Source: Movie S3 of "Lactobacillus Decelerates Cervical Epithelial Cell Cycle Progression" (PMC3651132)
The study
The authors add one of three Lactobacillus strains (L. rhamnosus, L. reuteri or L. crispatus) to cultured ME-180 cells, an epithelial-like human cervical carcinoma line, and test whether the bacteria affect the host cell cycle. They use live-cell microscopy, DNA-synthesis assays and flow cytometry.

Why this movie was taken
It is the L. reuteri example (strain FJ1, originally from human saliva) in a set of four movies; the others show ME-180 cells alone and with each of the other two strains. The cells were grown overnight to a non-confluent monolayer on poly-D-lysine-coated glass-bottom dishes, then kept with the bacteria at 37°C in 5% CO2. Imaging is differential interference contrast (DIC) with a 20× objective: grey-scale, single panel, no fluorescent marker, neither human cells nor bacteria labelled. One image was taken every 10 min for 16 h (97 frames); the printed clock runs from 00:00 h to 16:00 h. No scale bar is visible in the frames supplied.

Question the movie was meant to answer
What do the ME-180 cells and the bacteria do over 16 h together, and when and how often do the cells complete division?

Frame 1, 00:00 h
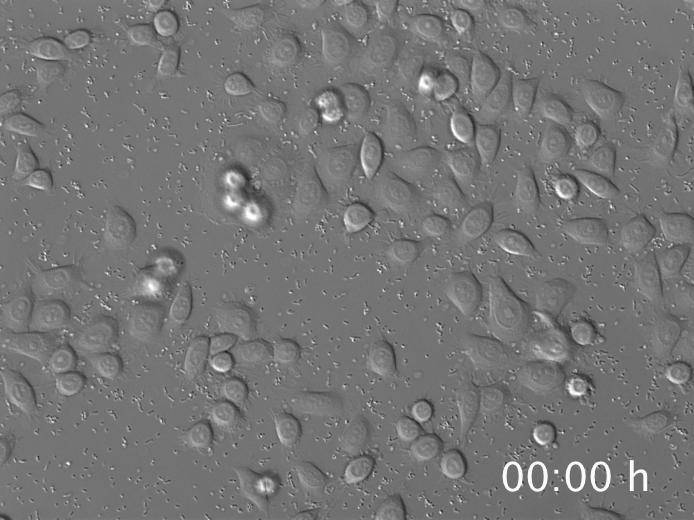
This is a co-culture of two organisms that draw on the same medium: ME-180 cervical carcinoma cells and the much smaller *Lactobacillus reuteri*. The human cells adhere, spread and crawl. To divide, each normally copies its DNA, rounds up as it enters mitosis, splits by cytokinesis and lets its daughters flatten again, so division can be followed without a label. *L. reuteri* is known to ferment sugars to lactate, ethanol or acetate and CO2, so its growth could acidify the medium and deplete its sugar. The experiment asks whether living alongside it changes when and how often the cells complete division.

At the start most ME-180 cells look like attached interphase cells: they are flattened, singly or in small islands, with smooth nuclei, distinct nucleoli and, in some, fine processes gripping the substrate. Open glass remains, so crowding should not yet limit most of them. A minority are round and refractile, some perched above the layer; these could be mitotic, poorly attached or dying, and one frame cannot separate these. The bacteria already outnumber the cells but are sparse, lying as single rods, pairs and small clumps mostly on bare glass, where the polycationic coating probably helps hold them. No widespread host damage is evident.

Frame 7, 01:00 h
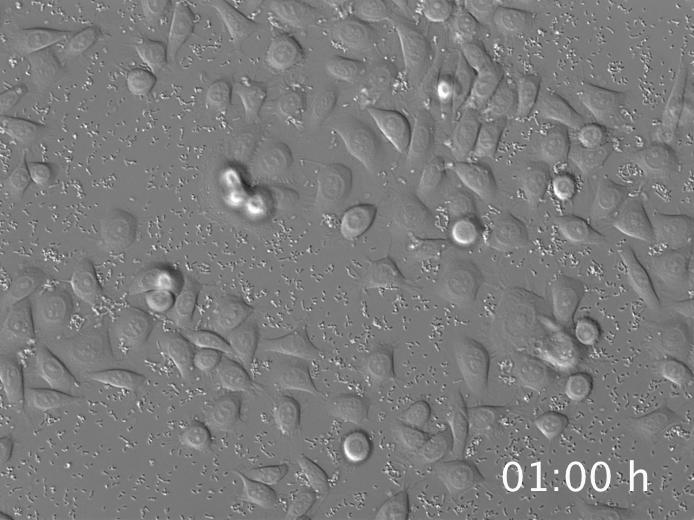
Some ME-180 cells are completing division within the first hour, so contact with *L. reuteri* has not immediately blocked mitotic exit. The two-lobed refractile cell in the upper island was already splitting at the start. Its daughters are distinct by 00:10 and both have flattened by about 00:40, a rapid return to adhesion. Two other attached cells have since rounded into smooth spheres, one at about 00:50 and one by 01:00, probably entering mitosis.

Rounding alone does not identify mitosis: one round cell in the lower right spread without visibly dividing, while the bright three-cell cluster stayed round and may be loosely attached or dying. Many other cells have become flatter and more angular as they crawl, perhaps regaining adhesion after handling.

Bacteria are denser on the glass and form more clumps, some against cell edges. Growth probably contributes, but settling from the medium could also add cells, so this increase is not a clean growth rate.

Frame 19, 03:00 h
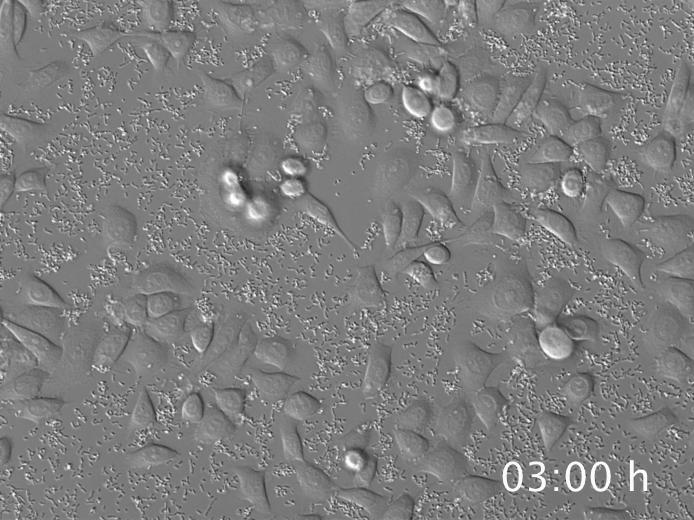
The ME-180 cells are going through a run of divisions alongside *L. reuteri*, so entry into and exit from mitosis both still work three hours in. At least six cells split in this interval, including the two that had rounded by 01:00, which supports the earlier reading of mitotic entry. The central cell shows the sequence: still attached at 01:00, round by 01:20, two daughters by 02:00 and flattening by 02:20. The lower round cell is slower, pinching only around 02:00. These cells had probably copied their DNA before or soon after the bacteria arrived, so their divisions cannot show whether new cycles are starting normally.

Two neighbours near the top and one very large cell at lower right have now rounded, probably for mitosis. The three-cell cluster remains round and undivided, making ordinary mitosis unlikely there.

Bacteria now pack the open glass in a denser mesh with larger clumps, probably largely through growth, though settling may still contribute.

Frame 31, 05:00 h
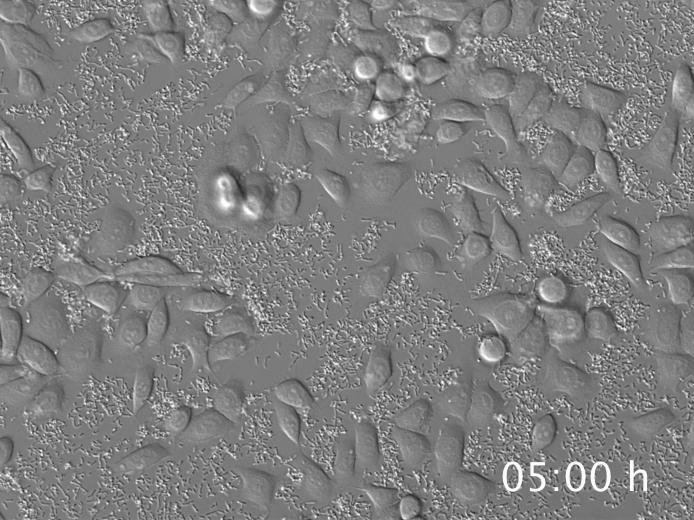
The ME-180 population is still entering mitosis at five hours, but few completed divisions can be followed here. The very large round cell becomes lobed by 03:20, briefly with more than two lobes, and has two halves by 03:30. These stay pressed together, and the boundary between them fades from 04:30 until by 04:50 only one flattened outline with one clear nucleus remains. The furrow may have regressed, which would leave a binucleate cell, or one daughter may have slid out of view; DIC cannot decide. Beside it, two cells have newly rounded by 04:40, as have others near the top.

Of the two neighbours read earlier as mitotic, one probably divides at 03:10: it becomes a smooth round body and a bright body above it. The smooth one elongates at times, while the bright one stays perched with bacteria around it, which suits a poorly attached daughter better than blebbing or death. The other has stayed round for about two hours, perhaps delayed in mitosis or poorly attached.

Bacteria thicken where already established, yet glass exposed as the lower-left island's cells crawl away stays nearly bare. That favours local growth over continued settling, with crawling cells probably also sweeping rods aside. Most host cells remain spread and motile.

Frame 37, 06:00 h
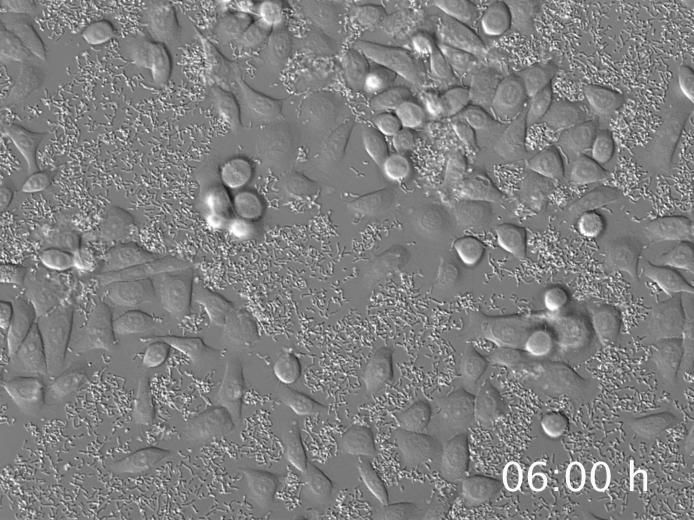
ME-180 cells are entering mitosis in a fresh wave while earlier ones finish it, so six hours with *L. reuteri* has not closed the G2-to-M step. Two cells already round at 05:00, one near the top and one at lower right, cleave by about 05:10 into paired daughters. At least six other attached cells round up, including two beside the bright cluster. One broad, flat central cell narrows from about 05:20 and is a sphere by 05:50. That pace suits mitotic rounding, in which cells typically release adhesions, tighten the actomyosin cortex and swell, though these new spheres have not yet divided.

In other carcinoma lines, S and G2 together often last about ten hours, so these cells may have begun copying DNA before exposure; a block at G1/S could still be hidden.

The round neighbour of the lower-right divider shows no clear split after more than an hour. Crawling cells push beneath and around the bacterial heap near the upper island and displace it, so local bacterial density reflects host movement as well as growth.

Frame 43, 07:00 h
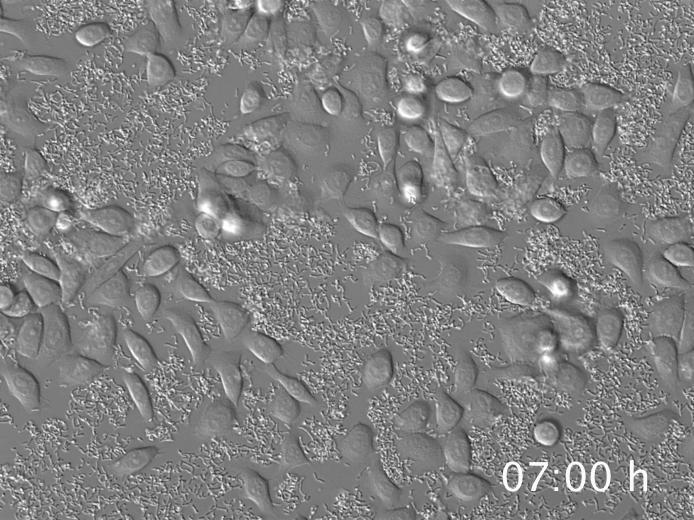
The ME-180 cells beside the bright cluster complete the mitosis they had entered by 06:00: both spheres cleave by about 06:20, and their daughters flatten over the next 30-40 minutes. A round cell on the upper island's lower edge also splits around 06:20. Cytokinesis and re-adhesion therefore still work near seven hours. Two spheres in the lower-right cluster probably divide as well. Each shrinks to about half its volume between 06:00 and 06:20, and a bright body lies against it, as if one daughter sat above the focal plane. One of them had been round since 04:30, so its mitosis was probably slow.

Other rounded cells behave differently. One in the centre and one to its right re-spread by 07:00 as single cells, with no cleavage visible, so the 06:00 note probably counted too many mitotic entries. Temporary loss of adhesion is the simplest explanation; mitotic slippage is possible but unsupported without seeing chromosomes. The isolated lower-right cell partly flattens, then rounds again, which also suits unstable adhesion.

Mitotic entry may be continuing: an attached upper-island cell becomes a smooth sphere by 06:50. Nearby, migrating cells break up the bacterial heap, leaving grainy material over or under them; DIC cannot show whether any bacteria are internalised.

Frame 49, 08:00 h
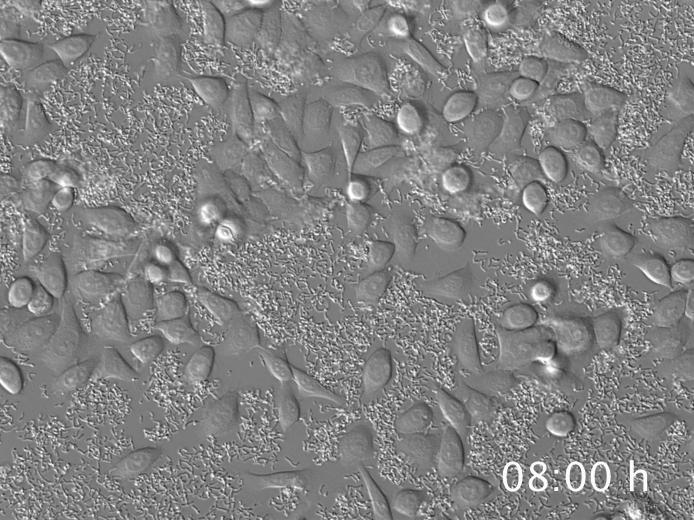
ME-180 cells are still both entering and completing mitosis at eight hours. The upper-island sphere that had rounded by 06:50 cleaves by about 07:20, confirming the earlier reading of mitotic entry. In the left island, an attached cell rounds by 07:10 and has split by 07:50, roughly 40 minutes from rounding to cleavage, so nothing suggests a delay inside mitosis for these two.

Rounding without division also continues. The cell above the lower-right cluster becomes nearly spherical around 07:30, then relaxes as a single cell. The isolated round cell below it flattens again and re-rounds by 07:50, strengthening the case for unstable adhesion. A cell in the broken-up bacterial heap shows a dark, pit-like inclusion, perhaps a vacuole, before rounding by 08:00; its fate is open, as is that of a new sphere near the top.

Migrating cells scatter that heap further, while bacterial cover on open glass changes little, too little to judge growth.

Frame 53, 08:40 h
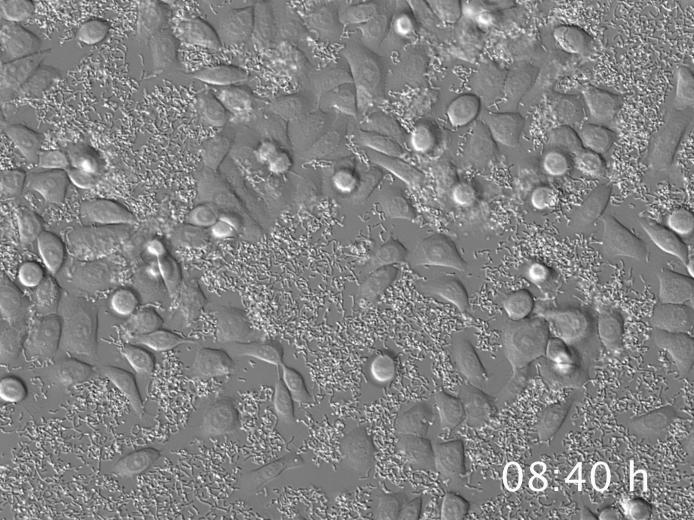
ME-180 cells keep rounding up, but cleavage is scarce in these 40 minutes, so new mitotic entry looks likelier than it is proven. The attached central cell is a sphere by 08:10 and stays single. In the left island a polygonal cell pulls in from about 08:20 and is round by 08:40. Earlier divisions here took about 40 minutes or more from rounding to cleavage, so neither is overdue.

An upper-island cell rounds by 08:20, then breaks into irregular bright lobes by 08:40. Cytokinesis with cortical blebbing would fit its timing, but so would apoptosis; whether two daughters spread should decide it.

Two ovoid cells in the right-hand group also become spheres by 08:10 and remain undivided, as does the cell with the pit-like inclusion. The isolated lower-right cell spreads again without dividing, reinforcing the weak-adhesion reading. One bright cell perched at the upper island's edge flattens and reveals a nucleus, so being bright and round need not mean dying.

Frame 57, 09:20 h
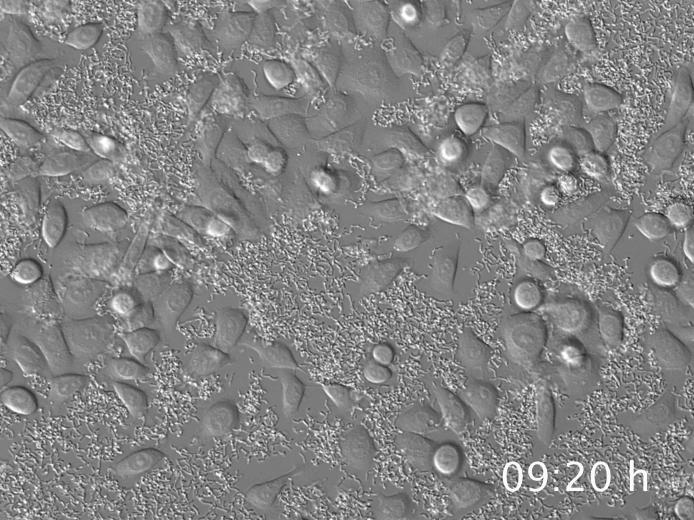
ME-180 cells are still completing mitosis beyond nine hours, and the scarcity of cleavage noted at 08:40 was mostly timing. The central sphere cleaves by 08:50, about 40 minutes after it rounded and much like earlier divisions, although its daughters remain round at 09:20. The lobed upper-island cell resolves into two daughters by 08:50 that are flattening by 09:20, so blebbing during cytokinesis now fits better than apoptosis. A bright cell near the top also appears to split by 09:00.

Entry into mitosis probably continues: one attached cell at lower centre and another near the right edge have just become spheres. The cell above the lower-right cluster rounds again, but its earlier relaxation makes its fate uncertain.

One round cell in the right-hand group becomes a small smooth body beside a grainy one, suggesting fragmentation or an uneven division. These divisions still cannot reveal a G1/S block. Bacterial cover on open glass shows little net change.

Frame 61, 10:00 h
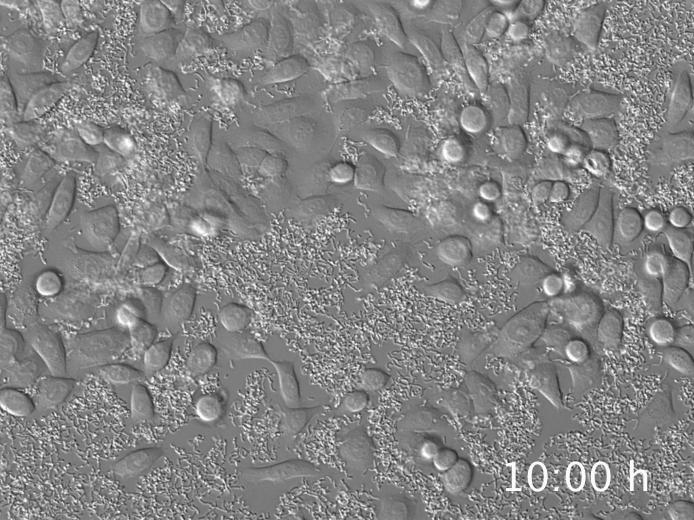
ME-180 cells are still entering and completing mitosis near ten hours, but several of these divisions are slow. The cell that carried the pit-like inclusion, spherical since 08:00, is two daughters by 09:40, about 100 minutes later. A sphere in the right-hand group is two bodies by 09:30, about 80 minutes after rounding, and one at the right edge divides between 09:30 and 09:50 after about an hour as a sphere. Most earlier divisions took 20-60 minutes, so these cells were probably held up in mitosis, but not arrested. The lower-centre cell is quicker: a sphere at 09:20, it has cleaved by 09:50, and the third rounded cell against the pair is a neighbour that was already attached there. Earlier daughters at lower centre and in the upper island are flattening.

New rounding continues: a pear-shaped cell near the upper bacterial heap and a flat lower-left cell both become spheres by about 09:40, probably entering mitosis, and remain single at 10:00. A left-island cell rounds at 09:30 but re-elongates undivided, more like transient loss of adhesion.

The small smooth and grainy bodies in the right-hand group now look like similar, adjoining cells, so my fragmentation or uneven-division reading is weaker and an ordinary division more likely. The cell above the lower-right cluster becomes a smaller sphere beside a bright irregular body by 09:50, either cleaving or blebbing. Bacterial cover shows no clear net change.

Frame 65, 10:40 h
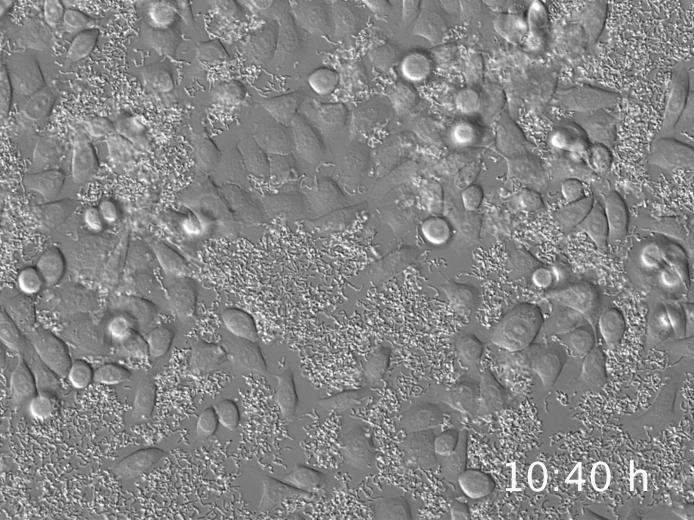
ME-180 cells still enter and complete mitosis beyond ten hours. One attached left-island cell rounds by 10:20 and has two daughters by 10:40, with no sign of mitotic delay. The sphere below the large central bacterial patch cleaves by 10:20 and its daughters are already ovoid and flattening. A right-edge sphere probably splits too, though neighbours overlap it. Entry probably continues, as an attached cell near the top and another right of centre have just become spheres.

If S plus G2 takes about ten hours here, as in other carcinoma lines, cells dividing now were near the G1/S boundary at exposure. Continued division therefore begins to argue against a complete, immediate G1/S block, but variable cycle lengths prevent a firm conclusion.

A round cell in the lower-right cluster re-spreads undivided. The sphere with the bright irregular body above that cluster yields no spreading daughters, so blebbing or a neighbouring fragment now seems likelier than cleavage. Bacterial cover shows no clear net change.

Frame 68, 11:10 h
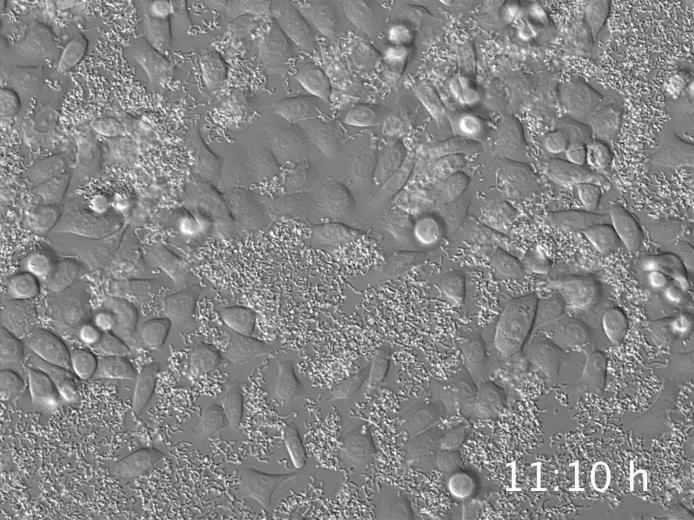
ME-180 cells still enter and finish mitosis past eleven hours. The sphere near the top that had rounded by 10:40 is two bodies by 11:10, confirming it as mitotic. The upper-island sphere that rounded by about 09:40 shows a line across it from 10:50 and two lobes by 11:10, so it reached cleavage slowly, after about 90 minutes. Beside it sits a round cell that can be followed back to about 03:00, one of the two neighbours that rounded then. It has neither divided nor spread in eight hours, so mitotic arrest, slow death or lasting loss of adhesion are all possible.

In the left island, a bright perched cell lengthens at 10:50 and is a pair by 11:00; a lower-left round cell becomes two spreading bodies at the same time, probably a division. The daughters below the bacterial patch are now flat. The earlier left-island pair remains rounded and has drifted apart, so its re-adhesion is slower than usual here.

An ovoid cell at lower right is a sphere by 10:50, probably entering mitosis, while the sphere right of centre is still undivided after at least 30 minutes, within the usual delay.

The sphere above the lower-right cluster spreads as one cell by 11:10, favouring reversible rounding over death or cleavage. A cell near the top also re-spreads undivided. A grainy body appears near the right edge, possibly a dying cell that drifted in. Bacterial cover shows no clear net change.

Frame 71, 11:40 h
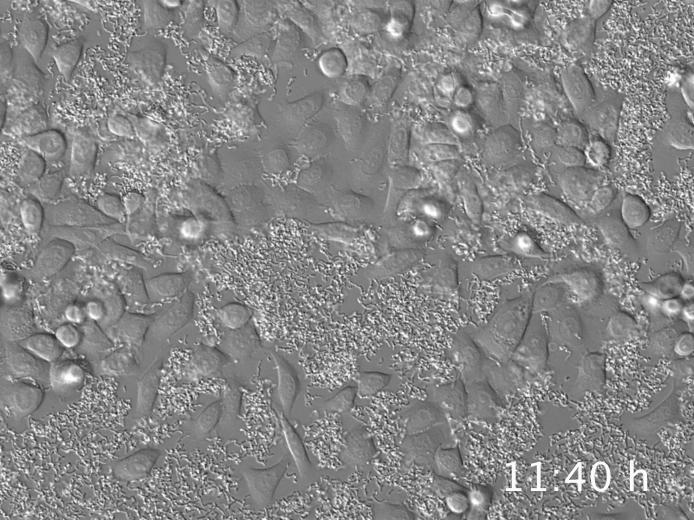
ME-180 cells are completing mitosis beyond eleven hours at the usual pace, so the two spheres flagged earlier were mitotic. The one right of centre pinches by 11:20 and is two daughters by 11:30, some 50 minutes after it was first seen as a sphere. The lower-right sphere splits by 11:20, only about 30 minutes after rounding. Both pairs are still rounded at 11:40.

Entry probably continues: a spindle-shaped attached cell near the top draws in from 11:20 and is a sphere by 11:40. A right-hand cell becomes pear-shaped but has only partly withdrawn, so its fate is open.

Re-adhesion varies. The pair beside the upper bacterial heap is flattening, whereas the other left-island pair remains round, now beside a third sphere. At lower left, one presumed daughter spreads while its partner stays bright and round. Slow adhesion is likelier than failed cytokinesis, since the bodies are separate.

Bacterial cover shows no clear net change.

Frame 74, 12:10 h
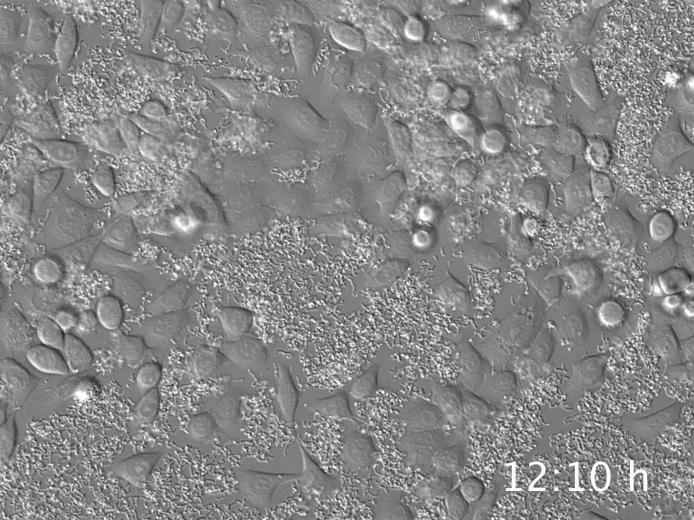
ME-180 cells are probably entering mitosis as a new group at twelve hours, although I see no unambiguous new cleavage in these 30 minutes. A flat left-island cell with a visible nucleus draws in by 11:50 and is a sphere by 12:00; a flat cell in the right-hand group follows the same course. The pear-shaped right-hand cell finishes withdrawing and is a sphere by 12:10, and another appears beside the upper-island pair. If these divide, they would strengthen the case against a complete, immediate G1/S block, since S plus G2 may fit within their exposure time.

Rounding remains an imperfect guide: the sphere near the top elongates again undivided, so my 11:40 reading of mitotic entry there was probably wrong.

Re-adhesion is still uneven. The third sphere beside the left-island pair flattens into an ovoid, and one lower-right daughter spreads, whereas the pair right of centre remains round. Bacterial cover shows no clear net change.

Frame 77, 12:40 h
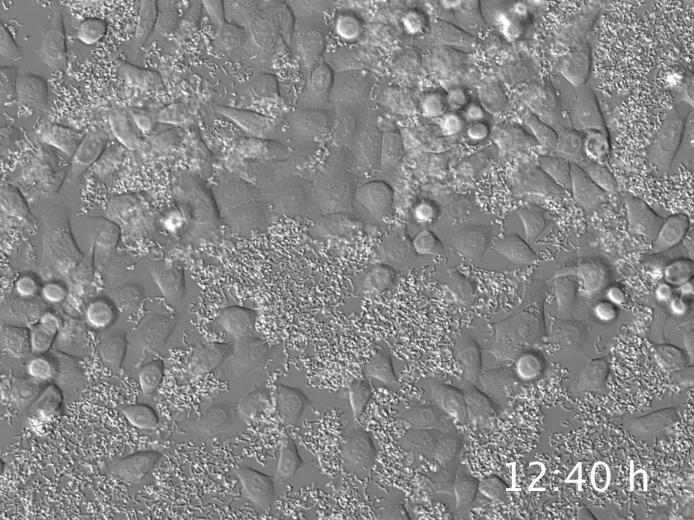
ME-180 cells complete division as a group past twelve hours, confirming three of the spheres seen at 12:10 as mitotic. The left-island sphere is a pair by 12:20, about 20 minutes after it became round. The sphere beside the upper-island pair shows a line across its middle at 12:20, a chromosome plate or an early furrow, and is two bodies by 12:30. One in the right-hand group cleaves at the same time. If S plus G2 takes about ten hours here, these cells probably passed G1/S after exposure. That strengthens the case against a complete, immediate block, though a slowed or partial one stays possible.

Entry probably continues: a flat lower-right cell with a visible nucleus is a sphere by 12:30, as is the ovoid cell near the top, and two left-island cells round by 12:20. The ovoid right-edge cell instead re-extends undivided with its nucleus visible, so its rounding was not mitotic.

One daughter right of centre finally spreads while its sister stays round. Bacterial cover shows no clear net change.

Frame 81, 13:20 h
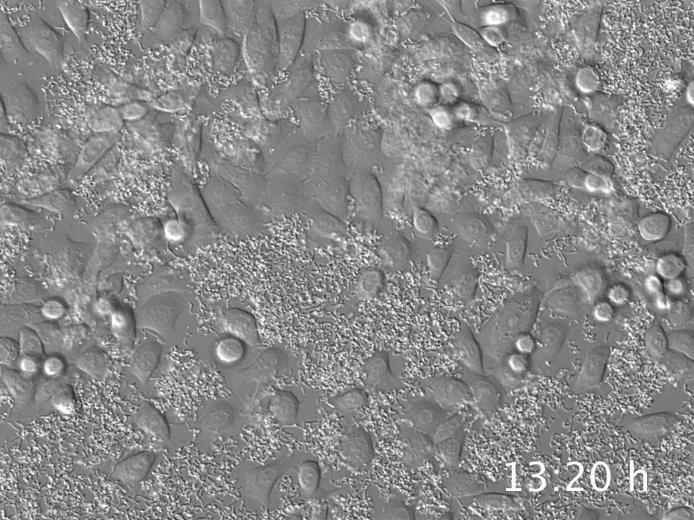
ME-180 cells complete another group of divisions past thirteen hours, so the case against a complete, immediate G1/S block grows a little, with the same caveats about cycle length. Both left-island cells that had rounded by 12:20 divide, one by 12:50 and the other by 13:00, and the lower-right sphere is a pair by 13:00. In this group rounding to cleavage takes about 30-40 minutes, with no sign of slow mitosis.

Entry probably continues: spheres appear in the right-hand group by 12:50 and 13:00, and one beside the central bacterial patch by 13:20. The second right-hand sphere is irregular and bright by 13:20, either cleaving or blebbing. Between these two, a round cell that has stayed there undivided since about 09:00 now shows dark pits, probably vacuoles, so it may be stressed or dying.

The last round daughter right of centre settles by 13:20 with its nucleus visible, nearly two hours after division, supporting slow re-adhesion over failed division or death. The sphere near the top is smaller and undivided after about 50 minutes, so its mitotic entry is now less certain. Bacterial cover shows no clear net change.

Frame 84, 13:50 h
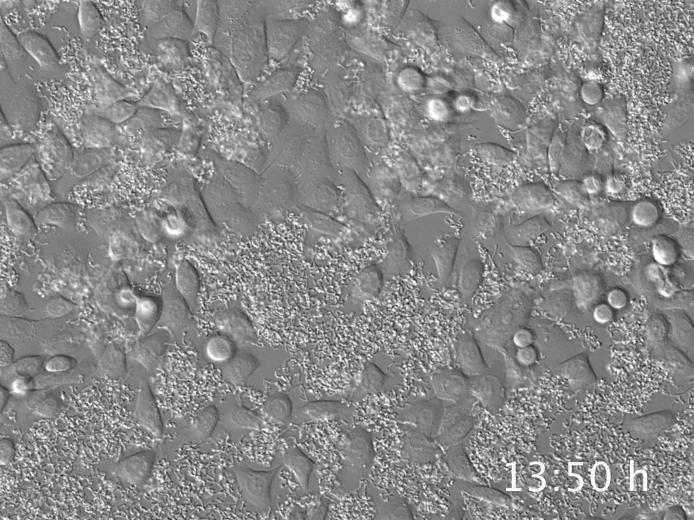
ME-180 cells are still completing mitosis near fourteen hours: the irregular, bright right-hand cell is two distinct bodies by 13:30, so it was cleaving rather than only blebbing. Both bodies remain round at 13:50. A second sphere above it shrinks by 13:40 beneath a bright grainy body. A daughter-sized cell would fit, but so would blebbing or attached bacteria, so I do not count it as a division.

Entry probably continues. The ovoid cell near the right edge becomes a smooth sphere by 13:30, and the sphere beside the central bacterial patch is undivided after 30 minutes, within the usual delay. The sphere near the top turns lobed and irregular by 13:50, again either late cleavage or blebbing.

Re-adhesion stays uneven: a left-island pair begins flattening by 13:30, while the lower-right pair is still round about 50 minutes after division. A left-island sphere also spreads without dividing. Bacterial cover shows no clear net change.

